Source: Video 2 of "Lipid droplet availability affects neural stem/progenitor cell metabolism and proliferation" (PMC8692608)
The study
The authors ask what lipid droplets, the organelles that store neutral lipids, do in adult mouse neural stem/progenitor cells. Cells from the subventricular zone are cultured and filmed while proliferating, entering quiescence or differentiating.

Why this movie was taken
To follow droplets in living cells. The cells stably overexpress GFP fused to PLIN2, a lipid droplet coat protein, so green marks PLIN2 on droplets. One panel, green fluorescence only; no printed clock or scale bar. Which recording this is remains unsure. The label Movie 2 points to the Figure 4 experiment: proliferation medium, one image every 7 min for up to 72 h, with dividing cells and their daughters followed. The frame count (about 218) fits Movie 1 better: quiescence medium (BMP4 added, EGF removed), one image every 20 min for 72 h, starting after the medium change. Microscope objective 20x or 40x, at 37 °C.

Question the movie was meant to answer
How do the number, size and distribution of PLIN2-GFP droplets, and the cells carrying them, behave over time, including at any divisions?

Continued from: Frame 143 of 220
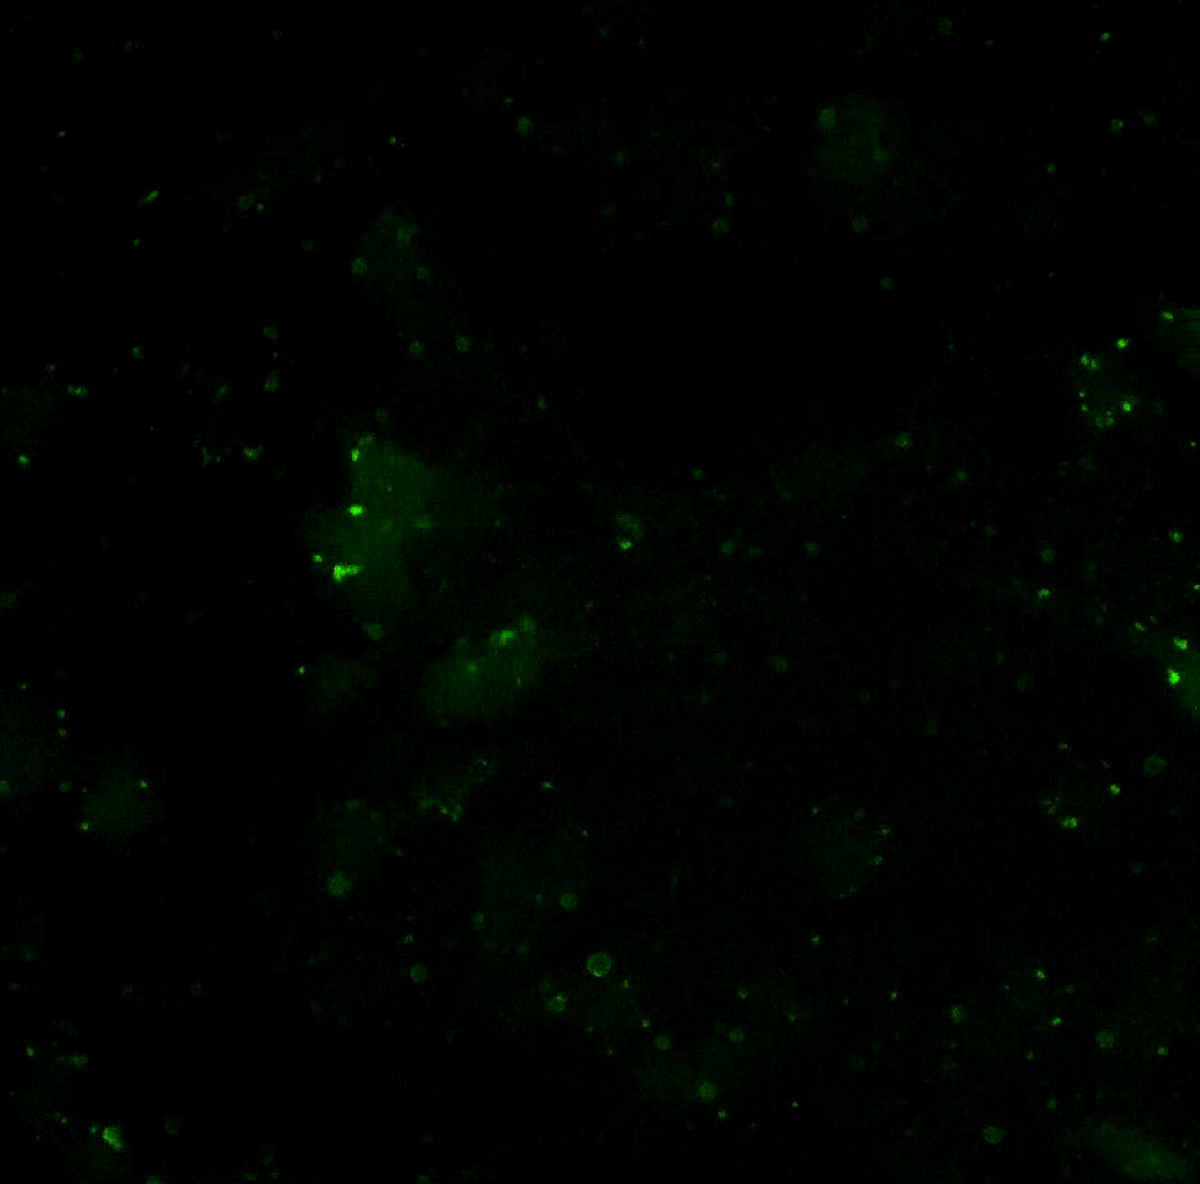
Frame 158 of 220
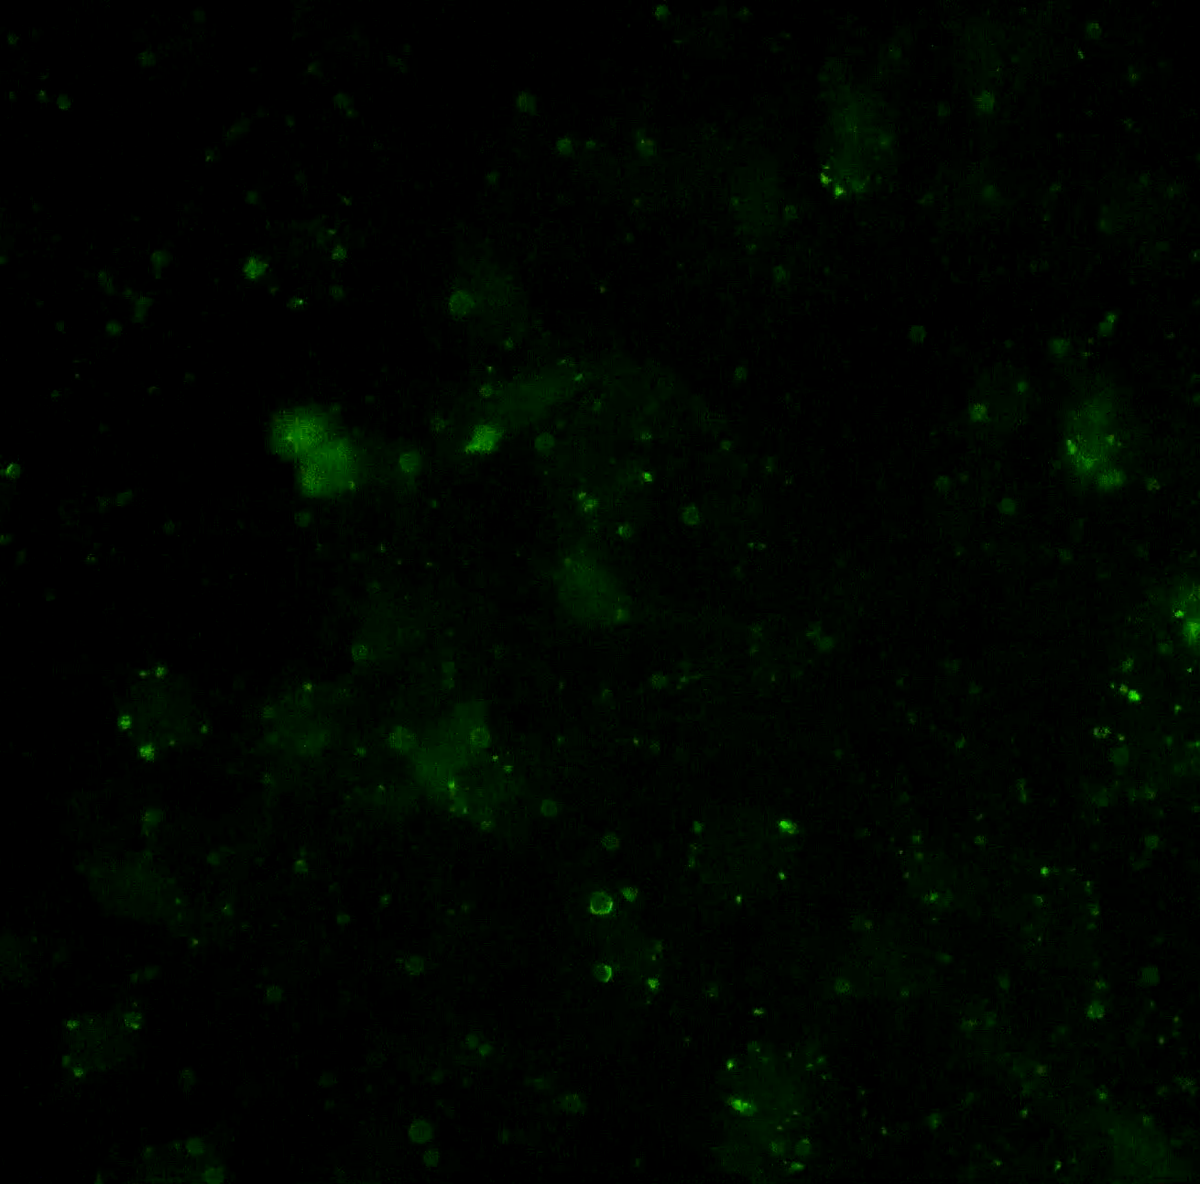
The hazy progenitor that rounded at frame 141 completes its division, and a droplet carrier from the upper cluster begins another. The hazy cell stretches into a two-lobed body over frames 144 to 147 and by frame 148 resolves into two similarly dim bodies, which then migrate apart. With the compact bright stage already seen, division explains this better than separation of overlapping cells. The droplets along its margin end up near one or both bodies, too close to neighbours' spots to share out.

The two-lobed upper cluster breaks up, and by frame 151 a rounded cell with droplets at its margin stands apart from an elongated droplet-rich neighbour. The rounded cell changes little until frame 155, brightens at 156 to 157, and by frame 158 is replaced by two compact, similarly bright bodies pressed together. Mitotic rounding followed by cytokinesis would explain this, since rounding thickens the cytoplasm and concentrates PLIN2 haze. Its droplets are no longer distinct, probably because the rounded bodies lie above focus, so this is not evidence of lipolysis, and how the store was partitioned cannot yet be judged.

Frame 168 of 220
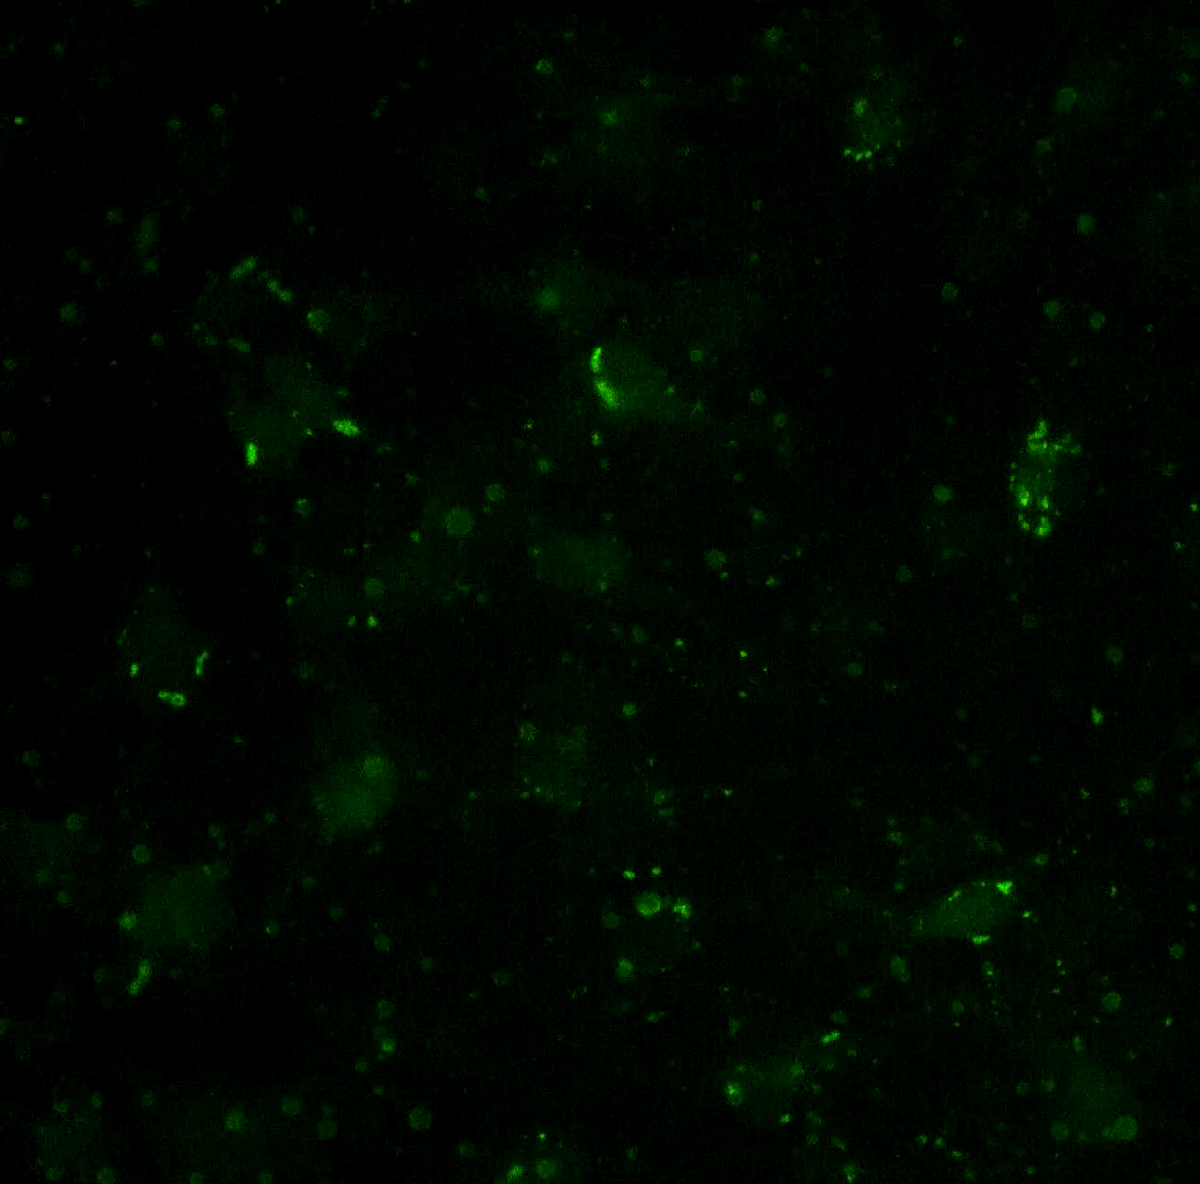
The division reported at frame 158 now gains support, and the cell's droplet store survives it. Within two frames the paired rounded bodies flatten and their concentrated PLIN2 haze falls, while two discrete droplet clusters come back into view. Such a quick return fits droplets hidden by rounding or focus better than breakdown and resynthesis. The clusters stay similarly bright and draw apart by frame 168, so each daughter probably inherited one. The hazy bodies still overlap, however, so one cell holding both clusters is not excluded, and brightness does not measure lipid shared.

The elongated neighbour migrates away from the pair, its compact patch opening into several spots and then a crescent at its trailing side, again reversible clustering. The carrier near the field edge resolves into many small droplets around its body as haze drops, probably through spreading or focus rather than new droplet formation. Another carrier migrates inward from that edge, keeping droplets along its margins.

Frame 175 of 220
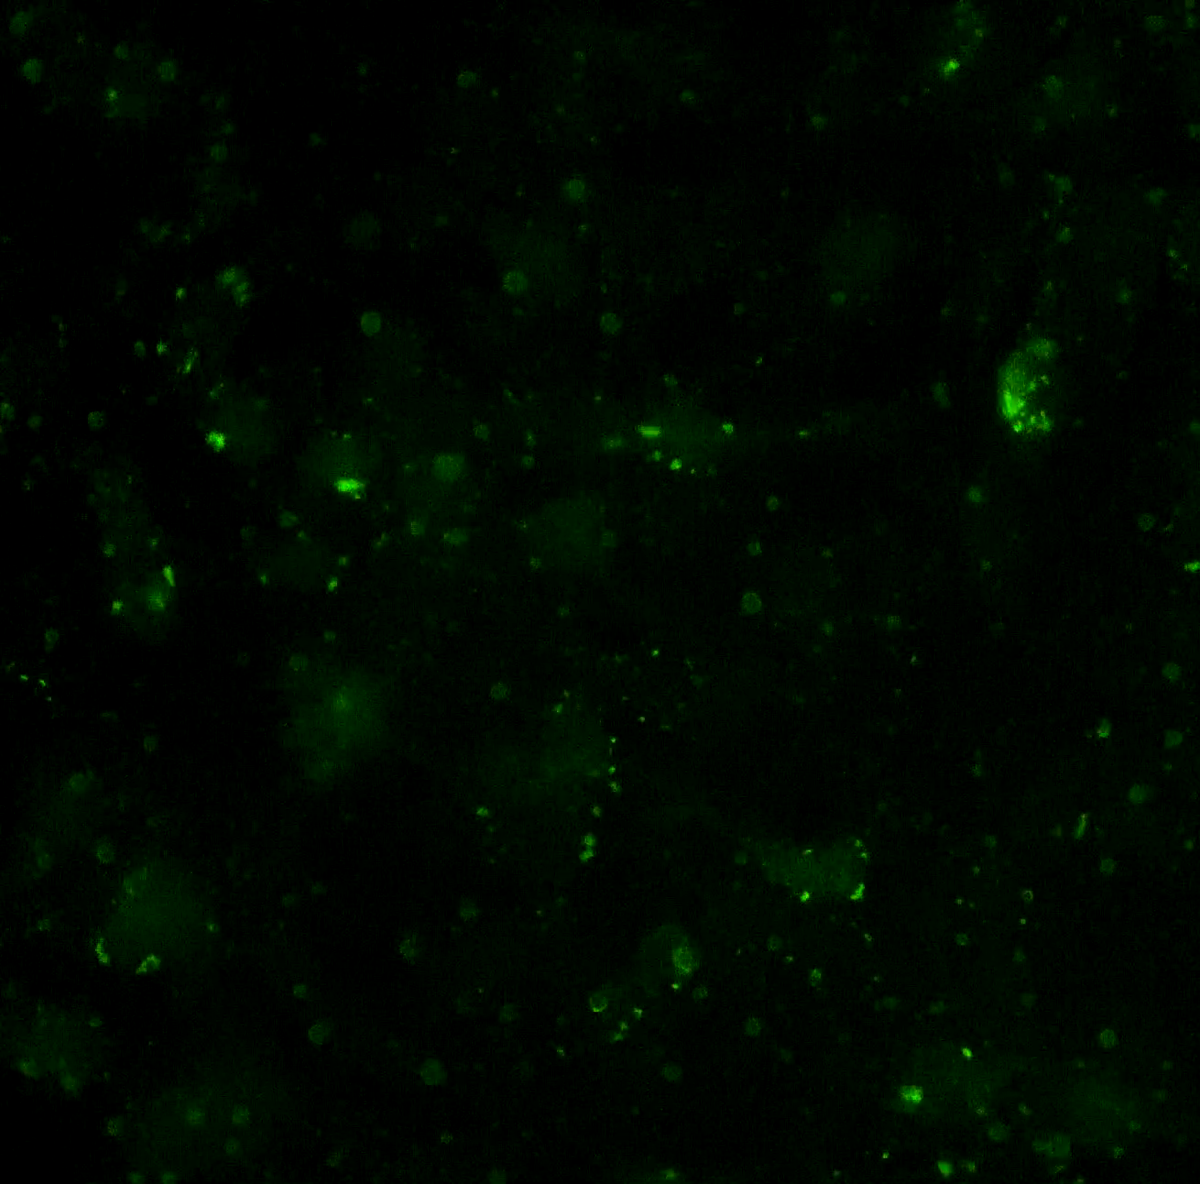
The division suspected at frame 158 is now well supported: the two hazy bodies separate with a dark gap between them, and each keeps one bright droplet cluster. One cell holding both clusters is no longer likely, so both daughters probably inherited part of the mother's store, though not necessarily equally.

Another droplet carrier, below and to the side of this pair, may be dividing too. It draws in by frame 173, becomes a smooth, bright, round body at 174 that obscures its droplets, then gives way by 175 to a dimmer body with spots and a faint second body beside it. Mitotic rounding and rapid respreading fit, but the second body could be a neighbour.

The elongated neighbour's crescent opens into spots around its body while a long process extends with a droplet along it. The edge carrier migrates and compacts, its haze brightening; this could precede division or reflect rounding during migration. A lower carrier advances with droplets mainly at its rear.

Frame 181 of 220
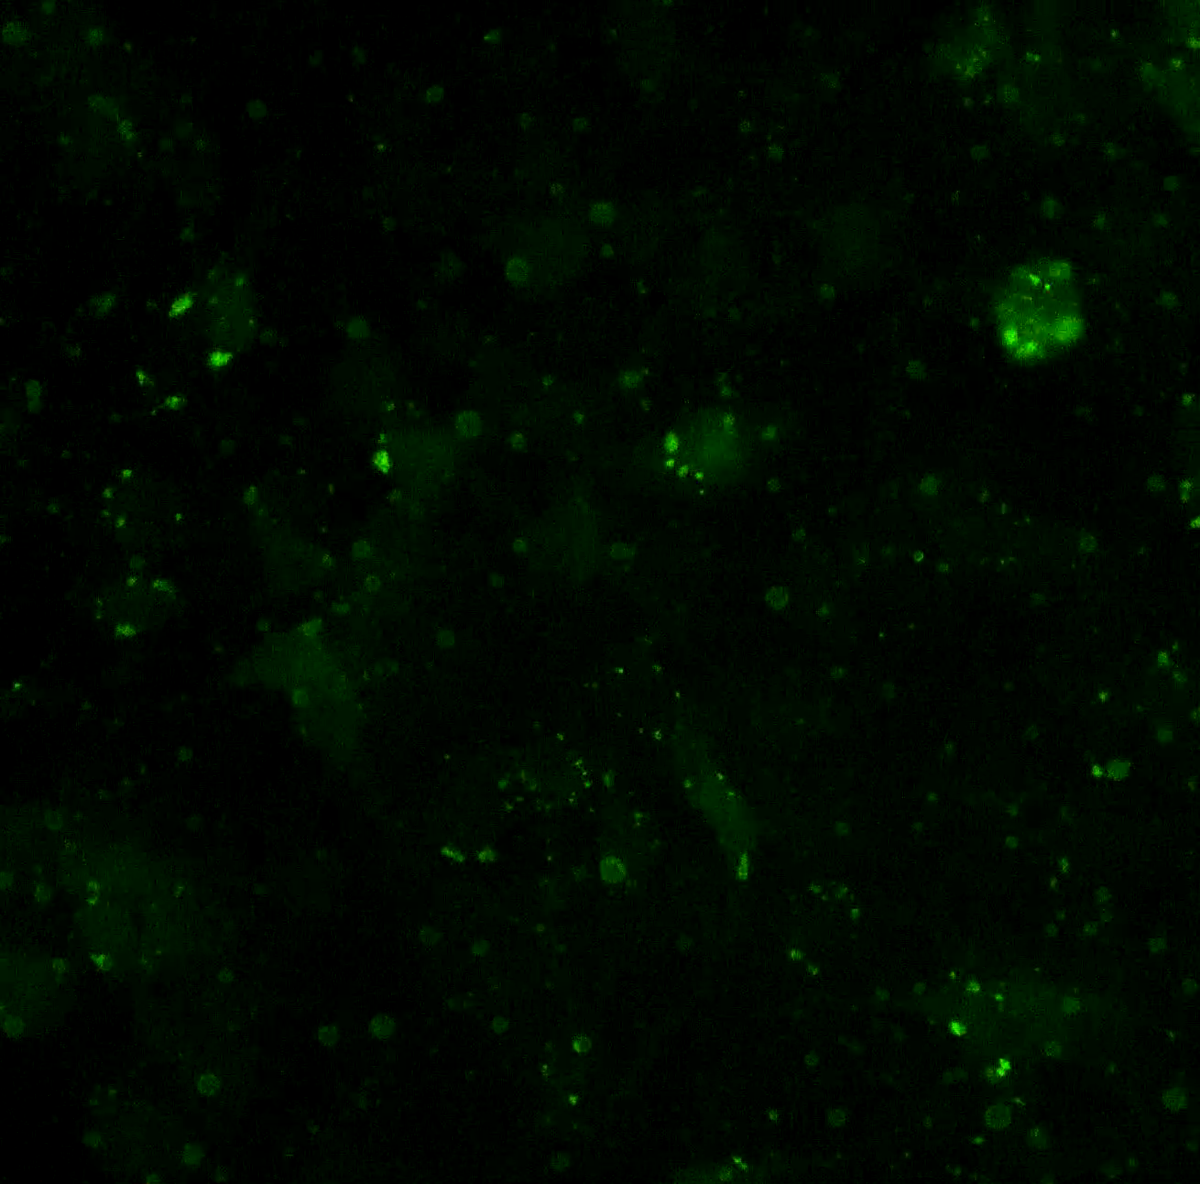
The possible division seen at frames 174 to 175 gains support: two similarly dim bodies now lie one above the other, each ringed by several small droplets. If they are sisters, the store went to both cells as many separate droplets, although a neighbour is still possible. The earlier daughters draw farther apart and each keeps a bright cluster, so the inherited store persists after division.

The edge carrier first gathers its droplets at its trailing side behind a dark region, probably the nucleus. By frame 181 it abruptly becomes round, its haze fills the body and its droplets spread around it. This could be mitotic entry, with loss of polarity scattering the droplets, but migrating cells here have rounded without dividing.

The elongated neighbour keeps its droplets opposite its process, which is much less evident by the end as the body compacts. The lower carrier narrows into a spindle and advances, with its brightest droplets trailing. Both suggest that droplet position follows cell polarity.

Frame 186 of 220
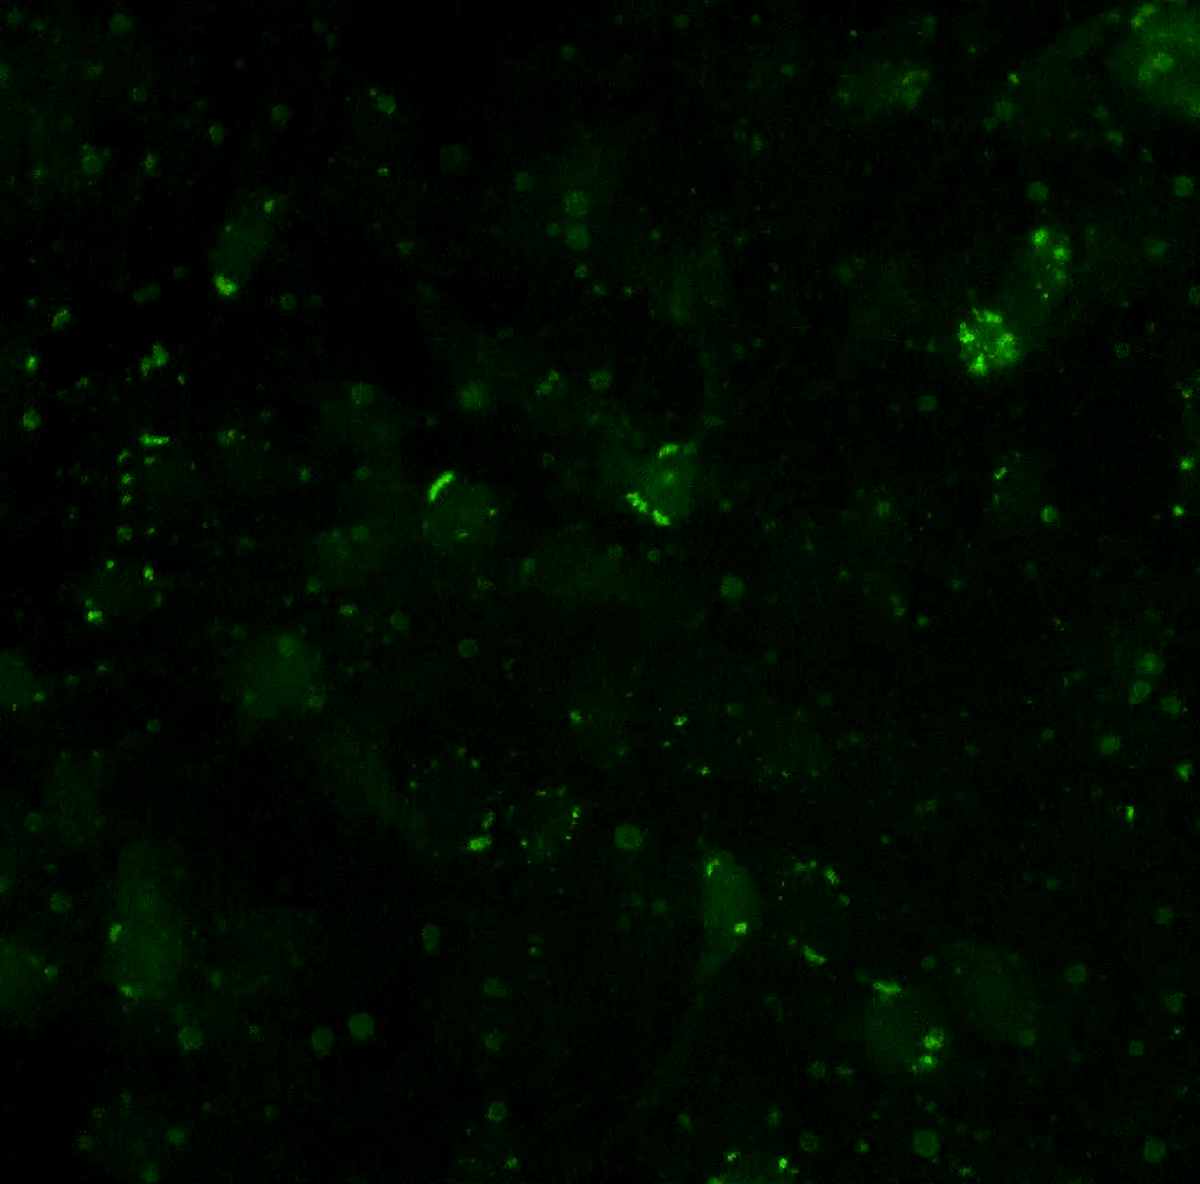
The edge carrier's rounding now proves to be mitotic entry, and the division splits its large droplet store unequally. The cell lengthens at frame 182 with droplets around its margin, narrows into two lobes at 183, consistent with cytokinesis, and forms two separating droplet-bearing bodies by 186. The haze falls as droplets sharpen, so they persisted through division. The lower daughter is compact and packed with bright droplets, while the upper elongates around fewer, dimmer ones; the lower holds about two-thirds of the droplet-bound PLIN2 signal. Chance partitioning of clusters could produce this, although focus and cell shape may exaggerate it. If BMP4 replaced EGF about 60 h ago, these cells have not all arrested; in other mouse neural stem cell cultures, BMP4 left no detectable S/G2/M cells after 3 days [PMC8110534], so entry here looks delayed or incomplete.

One earlier daughter draws its cluster into a crescent beside its body, again suggesting repositioning of an inherited store.

The lower carrier reverses. A new long process grows from its former rear, where its bright droplet sits, and the body follows it, so the droplet that had trailed is at first on the leading side. Droplets therefore do not consistently trail; which end they mark depends on the cell's current direction.

